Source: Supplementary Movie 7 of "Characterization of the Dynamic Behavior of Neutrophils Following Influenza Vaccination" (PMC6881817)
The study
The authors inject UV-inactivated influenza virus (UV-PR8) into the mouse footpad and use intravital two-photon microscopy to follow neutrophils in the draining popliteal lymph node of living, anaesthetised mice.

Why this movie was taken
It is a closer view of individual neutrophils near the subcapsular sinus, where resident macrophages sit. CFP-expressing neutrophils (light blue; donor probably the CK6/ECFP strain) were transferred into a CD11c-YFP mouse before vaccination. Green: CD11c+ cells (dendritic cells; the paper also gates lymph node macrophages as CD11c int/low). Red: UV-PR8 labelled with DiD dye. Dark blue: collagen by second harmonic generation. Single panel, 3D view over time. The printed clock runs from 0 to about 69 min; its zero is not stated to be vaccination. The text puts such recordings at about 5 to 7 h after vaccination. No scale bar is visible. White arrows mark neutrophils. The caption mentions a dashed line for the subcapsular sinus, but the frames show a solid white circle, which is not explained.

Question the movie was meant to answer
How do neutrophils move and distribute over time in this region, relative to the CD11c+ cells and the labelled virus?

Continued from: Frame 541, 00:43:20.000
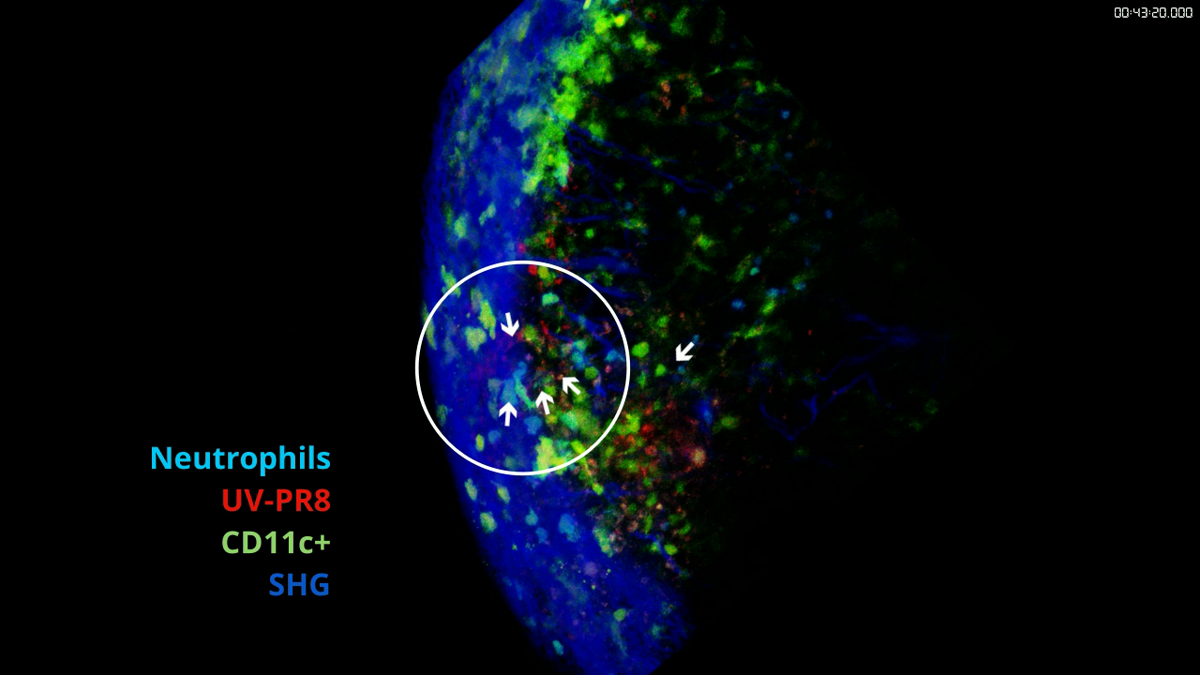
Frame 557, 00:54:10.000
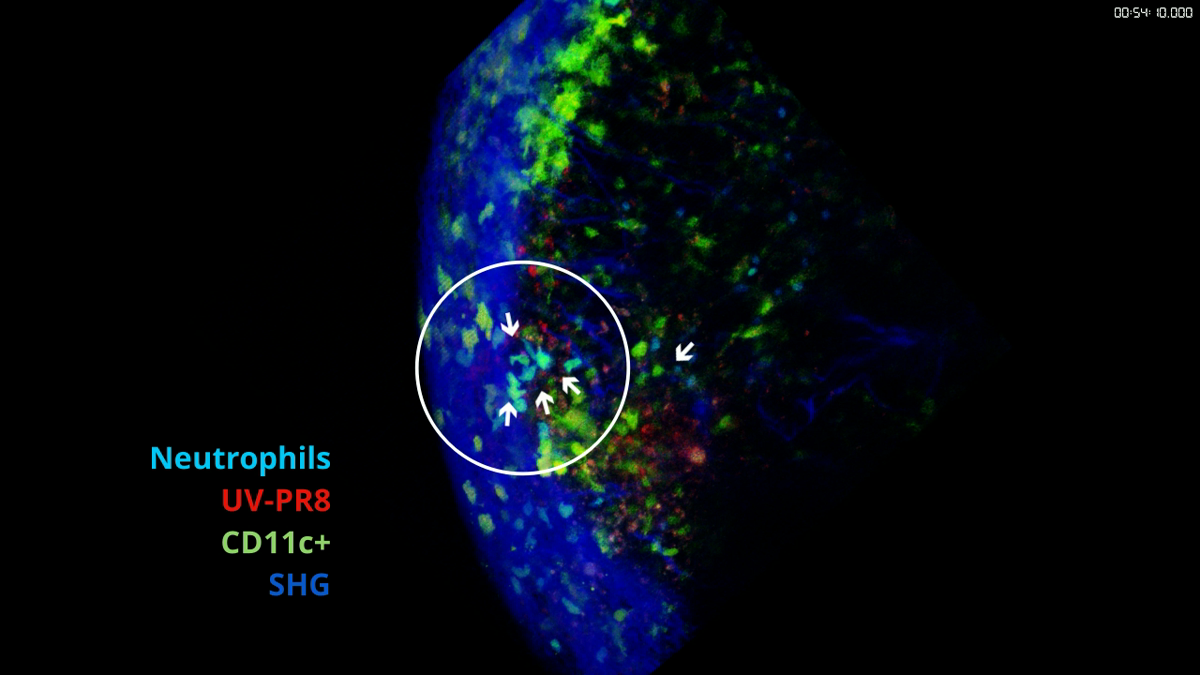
The neutrophils build the cluster by converging from several sides. An elongated CFP+ cell, which had come from the deeper virus deposit, meets the pair inside the circle at about 50 minutes, and one body then advances about one cell length toward the cluster's parenchymal edge. A second enters from above, follows the capsule side for about three cell lengths and turns down toward the group. A third climbs the margin from below, behind the one that went before it. Crawling from different directions to one spot supports a local attractant, although identities could be exchanged where cells touch.

Growth is fairly steady rather than sudden: CFP area at the site rises at almost every time point and nearly doubles in 11 minutes. By 52 minutes a curved chain spans the arrowed site, and two minutes later it has reshaped into a branched string. Neutrophils amplifying their own recruitment, as LTB4 does elsewhere, remain plausible, but the growth rate does not demand it.

Nearby CD11c+ cells stay put. One CFP+ body in the arc coincides with a bright UV-PR8 spot at about 48 to 50 minutes, brighter than in neutrophils still outside; uptake or overlap with debris could explain it. Macrophage death is not shown.

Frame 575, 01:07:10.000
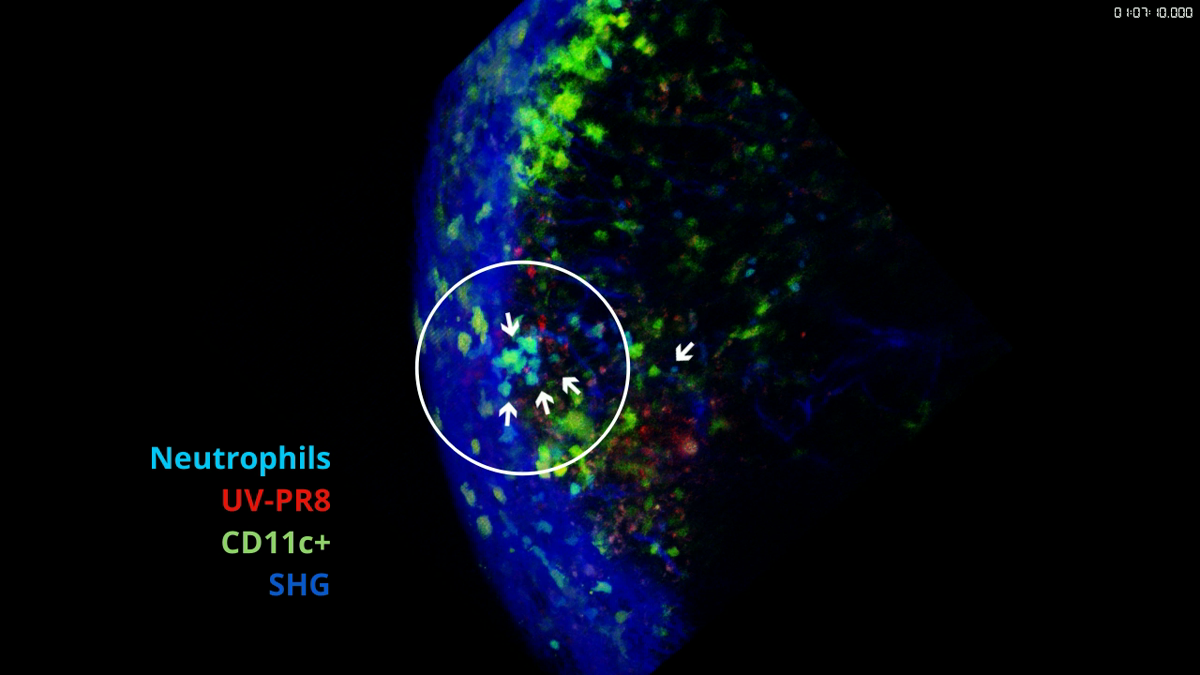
The neutrophils turn a chain into a compact swarm mainly by drawing together, with at least two probable late joiners. The CFP+ cell at the group's parenchymal edge becomes a lobe of it by about 58 to 61 minutes, and the one that skirted the capsule side touches the upper edge by about 61 minutes. Meanwhile the lower chain breaks up, leaving a rounded body or two on the capsule side. The main mass stays put, with little change in CFP area, and keeps reshaping, which fits adhesion and a local attractant acting against continued crawling.

A compact spot, bright in the UV-PR8 and CD11c-YFP channels, lies within the cluster at about 58 to 61 minutes and then fades. Bright neutrophil cores show similar YFP-channel signal, so only the UV-PR8 part stands out. Neutrophils could be holding or covering virus-bearing debris, but overlap is possible and uptake is not shown. The rounded CD11c+ landmark beside the cluster dwindles to a trace in the same minutes.

More recruits approach from the parenchyma. One rounds the CD11c+ cell at the circle's edge and crawls at least three cell lengths toward the swarm, and another follows past the same cell.

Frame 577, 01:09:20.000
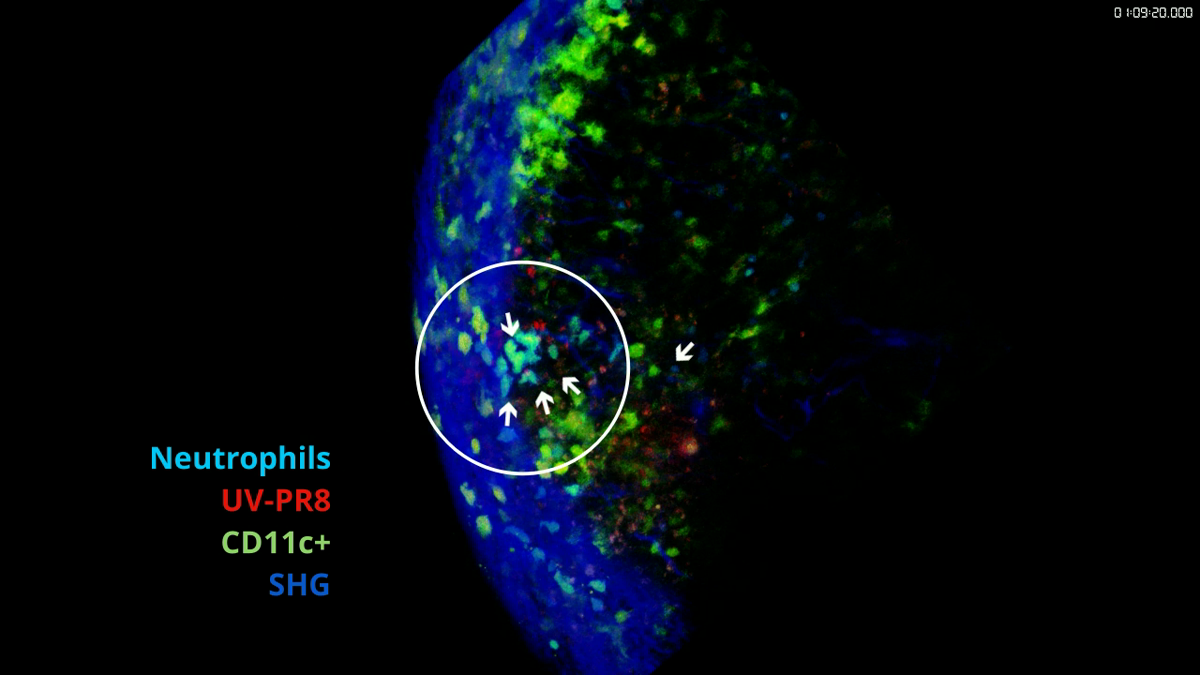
The swarm loosens internally without dispersing, so compactness is a fluctuating state rather than a fixed endpoint. This is a replay of the final two minutes, not an independent result. The upper neutrophils stay in contact but open into a curved mass around a gap. The rounded capsule-side cell stretches into a tapered body, and the cell opposite it separates. Nearby CD11c+ cells hold position, so the neutrophils are probably still extending and retracting within a local attractant and adhesive site.

Recruitment continues from the parenchyma. The neutrophil that rounded the stationary CD11c+ cell moves up to another cell length closer, and its follower stretches past the same cell toward the swarm. A small CFP+ body also becomes distinct among UV-PR8 granules beside the cluster; a depth shift could have revealed that one. At the isolated arrow, no new approach begins.

Together, the passes support single entries from several directions, steady growth over about 20 minutes and persistent rearrangement. The trigger and any virus uptake remain unshown.

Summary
The draining lymph node filters lymph from the vaccinated footpad, and cells under its capsule hold UV-PR8 when the clock starts. Sinus macrophages are the likely holders, but no macrophage-specific marker identifies them. For about 17 min no neutrophil gathers at the later swarm site, although some nearby reshape in place and others crawl, one along a deep collagen strand. A CFP+ patch forms elsewhere on the margin at about 22 min and breaks up between 32 and 43 min. At the later swarm site the first neutrophil emerges at about 32 min. Others follow along the margin from below, from above round the capsule side, and from the parenchyma. One track can be followed from the deeper virus deposit, past CD11c+ cells, to the swarm: about eight cell lengths in 39 min, with possible exchange of identity where it meets other neutrophils. The cluster grows fairly steadily until about 54 min, then stays level in area, compacts and keeps rearranging until 69 min, while further parenchymal recruits approach. This fits a local attractant plus adhesion; LTB4 produced by clustering neutrophils is a plausible amplifier known from other tissues (PMC7372224). The second pass replays the same recording, so it is not an independent repeat.

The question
Largely answered for movement, not for cause. Neutrophils go from scattered, uneven crawling (0 and 17 min) through patchy margin accumulation (30 min) to one persistent swarm beside virus-bearing and CD11c+ cells (54–69 min). The comparison of 0 with 69 min shows this redistribution best, and the frames from 32 to 54 min show convergence from several sides. Most CD11c+ cells move little, and the neutrophils' encounters with them can be brief. The movie's title places the swarm in the subcapsular sinus. The movie does not show attraction to virus itself, true contact, uptake or the trigger. UV-PR8 fades across the field, including where no swarm forms, so it cannot be read as clearance. Only transferred neutrophils are labelled, and this is one node; the paper's pre-vaccination recording is at lower magnification and is not a matched control.

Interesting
1. The rounded CD11c+ cell at the swarm site keeps its size until about 22 min, has lost roughly 40% of its area by 43 min and is nearly gone by 61 min, while a similar parenchymal cell is unchanged. The first neutrophil emerges beside it. A dying virus-holding cell could be the trigger, or neutrophils could be displacing it. Confidence is low, because a tilt could hide it. Image CD169 and a death dye together, then block macrophage death.

2. An earlier CFP+ patch on the margin shrinks as the swarm grows, and some of its cells move along the margin toward the swarm site. Swarming may need a stronger local cue, or one site may outcompete another. Confidence is moderate for the different outcomes, low for the cause. Mix wild-type and LTB4-receptor-deficient neutrophils, and compare focal laser damage of graded size.

3. Bright UV-PR8 spots coincide with a CFP+ body at about 48–50 min and with the cluster core at about 58–61 min, above the level in isolated neutrophils. Neutrophils may be taking up virus or covering virus-bearing debris. Confidence is low, because overlap in depth could mimic this. Use higher-resolution 3D imaging, spectral controls and a bleach-resistant virus label.

